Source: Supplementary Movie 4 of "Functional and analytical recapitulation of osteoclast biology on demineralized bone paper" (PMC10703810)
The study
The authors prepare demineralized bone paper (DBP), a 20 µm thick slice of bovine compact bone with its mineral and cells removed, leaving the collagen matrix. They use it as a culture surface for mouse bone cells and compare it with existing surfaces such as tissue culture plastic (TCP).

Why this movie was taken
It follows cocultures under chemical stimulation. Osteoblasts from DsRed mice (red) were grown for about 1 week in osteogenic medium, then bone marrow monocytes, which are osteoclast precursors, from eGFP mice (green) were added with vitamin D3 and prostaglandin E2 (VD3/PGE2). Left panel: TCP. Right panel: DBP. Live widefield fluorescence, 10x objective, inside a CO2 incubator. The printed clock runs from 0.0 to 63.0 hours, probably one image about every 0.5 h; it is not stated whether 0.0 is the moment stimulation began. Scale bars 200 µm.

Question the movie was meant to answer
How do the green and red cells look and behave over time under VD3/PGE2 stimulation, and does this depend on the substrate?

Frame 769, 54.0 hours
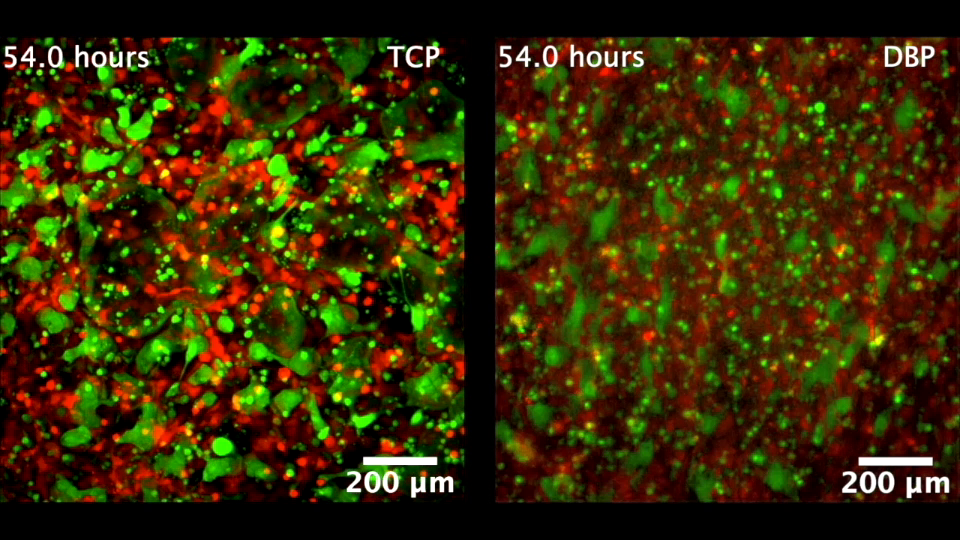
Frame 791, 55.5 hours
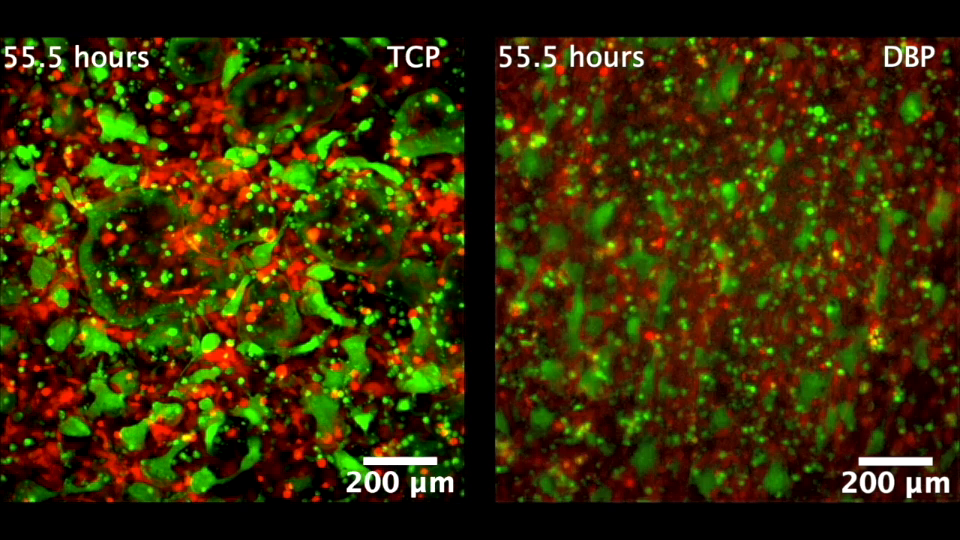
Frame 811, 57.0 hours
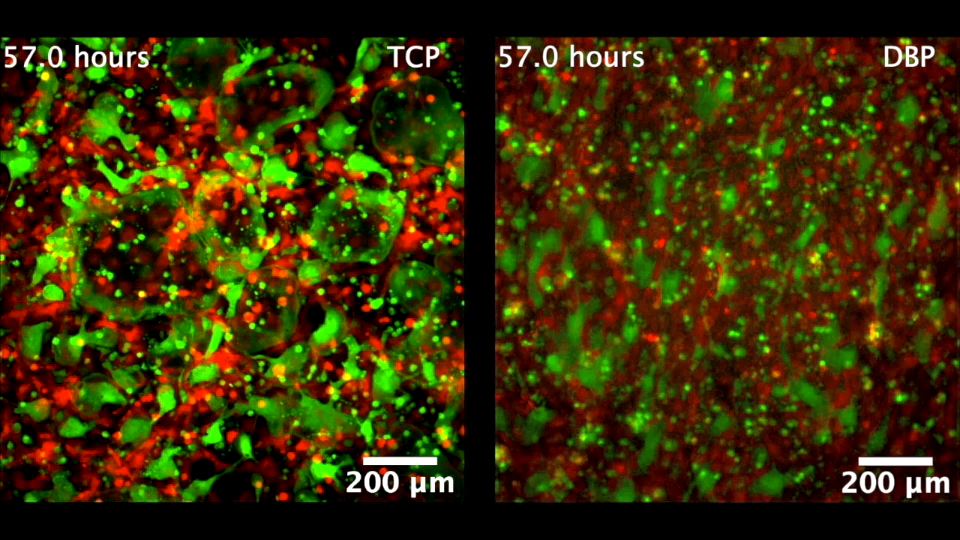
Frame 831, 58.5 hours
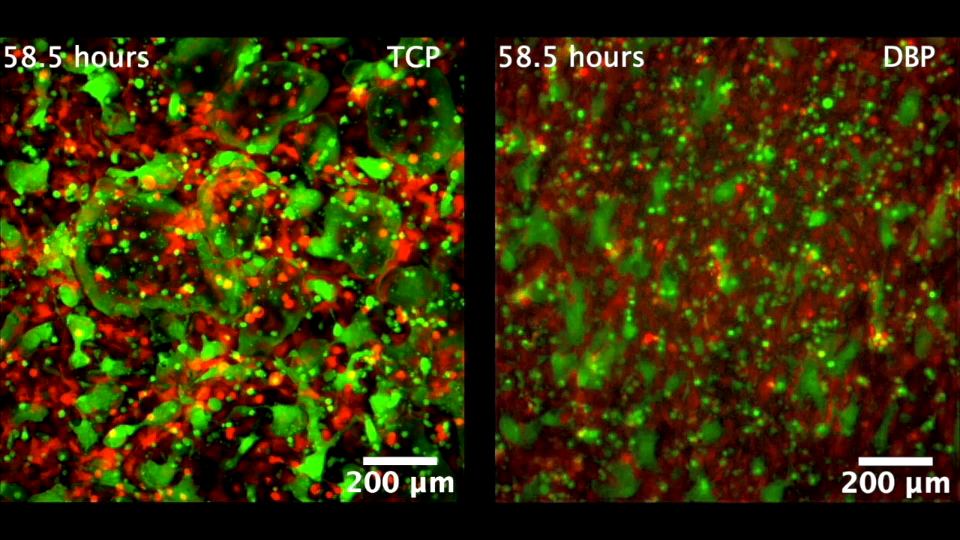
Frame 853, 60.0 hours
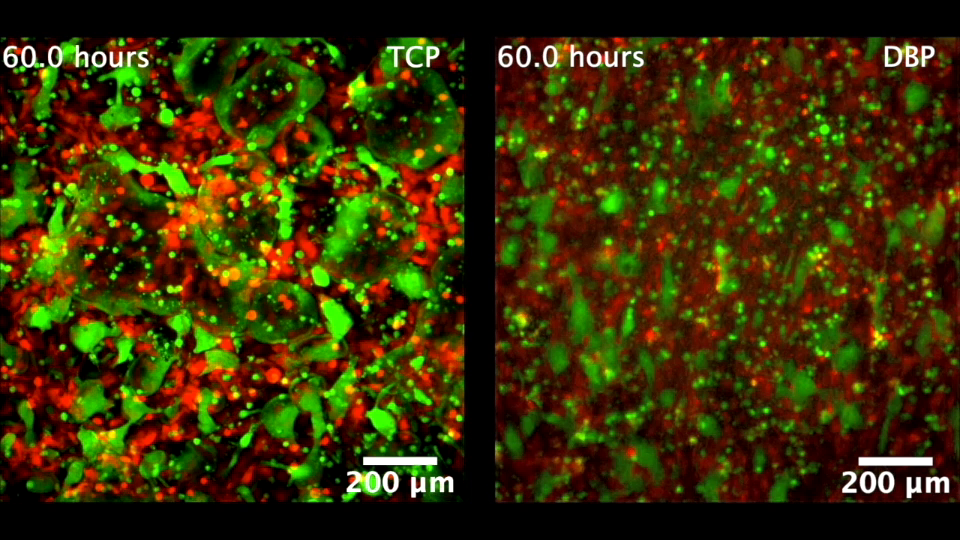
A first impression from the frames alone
The interiors of giant sheets look depleted of the diffuse osteoblast layer, leaving only rounded DsRed bodies. Seen: around 55.5-58.5 hours the areas enclosed by several rims look darker in diffuse DsRed than their surroundings and contain mainly small round DsRed and eGFP bodies, while spread osteoblast signal crowds outside the rims. The central ring is less clear. Inference: the sheets may spread beneath or between osteoblasts, reach the plastic and clear the spread cells from their footprint, with rounded osteoblasts left above. This differs from the gap test in the summary, which asked about dark areas around large eGFP cells in general rather than inside mature sheets. It could help explain why giant sheets form on TCP but not beneath the more continuous DBP layer. Sheets settling in areas that were already sparse would look similar.

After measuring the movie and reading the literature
Giant osteoclasts sit in osteoblast-poor patches on plastic
In one film on plastic, six of six very large bone-resorbing cells covered ground with less osteoblast fluorescence than the ring around them; two lay where osteoblasts were already sparse, while red had fallen in the other four, and whether the large cells caused that fall is unproven.

Osteoblasts and osteoclasts share one surface, so the question is whether giant osteoclasts on plastic lie in gaps of the osteoblast layer or make them. The evidence cannot settle cause: there is no depth information, no death dye and one field per movie, and the direct test of newly covered ground in Movie 4 was inconsistent.

The local contrast is real. In 6 of 6 traced sheets at frame 791, and 5 of 6 at 831, the interior holds less DsRed than the ring around it. The 791 result survives removing the colour correction or excluding green pixels. But against random outlines of the same shape only 2 of 6 (D, E) are unusually low; three are ordinary and the central one is brighter than most of the field. Elongated and diffuse red also remains inside, so 'only rounded bodies' is wrong.

Timing is mixed. Two footprints (C, D) were already sparse before the sheet came. Four (A, B, E, F) fell, yet only A and E fell beyond what regression to the mean allows at 791, and only E at 831.

Movie 5 offers one comparable giant sheet. Its core is nearly red-free; as it expands, red in the gained zone falls from 52 to 31 while the ring rises from 48 to 59; after the sheet vanishes, red inside the outline climbs from 22 to 36. The direction holds for every colour correction. Against it, the core was red-poor from the start, a band of osteoblasts persists inside, and a tile test moves from p=0.035 to p=0.24 with an 8-pixel shift, although a check suggests that shift is not a rigid drift.

Whether this is special to giant sheets or to plastic is untested. Compact eGFP cells seemed to show the same deficit on TCP and DBP, but this depended on the colour correction and largely disappeared without it. The suggested explanation of why giant sheets form only on TCP is neither supported nor excluded.

The source paper remarks on giant size and apoptosis; Fig. 6B shows red-poor ring interiors without comment, Fig. 6A draws osteoclasts between osteoblasts, and Supplementary Fig. 2 shows giant TRAP-stained cells without an osteoblast label. Contact repulsion of osteoblasts by osteoclasts in culture (PMC5482063) and discrete territories in vivo (PMC5775424) are published. What remains new is a small footprint measurement: a modest case of a known behaviour, with active clearing unproven.

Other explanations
(a) Sheets only settle in already sparse areas, no clearing: about 25%. For: C and D low beforehand, Movie 5 core red-poor early, swept zones null. Against: A, B, E, F were not low relative to their later values and fell, though only A and E exceed regression to the mean at 791.

(b) Optical or display effect (focus, red hidden by eGFP, contrast illusion): about 10%. For: interior red bodies are blurred; image step at 40 h. Against: the deficit survives with no colour correction and with green pixels excluded; crisp bodies are visible inside.

(c) Osteoblast death or engulfment in the footprint: about 5%. For: round bodies. Against: no evidence either way without a death dye; red returns after the Movie 5 sheet vanishes.

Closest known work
Nearest: PMC5482063 (opened), optogenetic Plexin-B1 paper: in coculture time-lapse, osteoblasts touching osteoclasts retract and separate within 30-40 min through Sema4D-Plexin-B1, offered as the explanation of spatial segregation. Same: osteoblasts yield ground to osteoclasts in a dish. Differs: individual migrating cells, not a dense osteoblast layer under a growing giant sheet; footprint coverage not reported in the passages read.

PMC5775424 (opened): intravital mouse skull; mature osteoblasts and osteoclasts mainly occupy discrete territories. Same: exclusion. Differs: in vivo, no giant sheets.

PMC10703810 (source, opened).

Left as new: only the footprint measurement under giant sheets (6 sheets, one field, plus one sheet in Movie 5). Searches in checks gave nothing closer.

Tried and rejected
Random-outline test: no depletion for A, C, F, opposite for B. Swept-zone test in Movie 4: inconsistent. Movie 5 tile test: sensitive to an 8 px shift. Compact eGFP cells as a size and substrate control: at correction 0.18 they show a deficit on TCP (median ln in/ring -0.40 to -0.56; n=21-24) and DBP (-0.45 to -0.56; n=18-25), but uncorrected it vanishes on TCP (-0.00 to +0.13) and is small on DBP (-0.08 to -0.13). I therefore withdraw the earlier statement that compact cells show the same deficit; this control is inconclusive. A check returned no output and was rerun as checks. Movies 6 and 7 unusable for red.

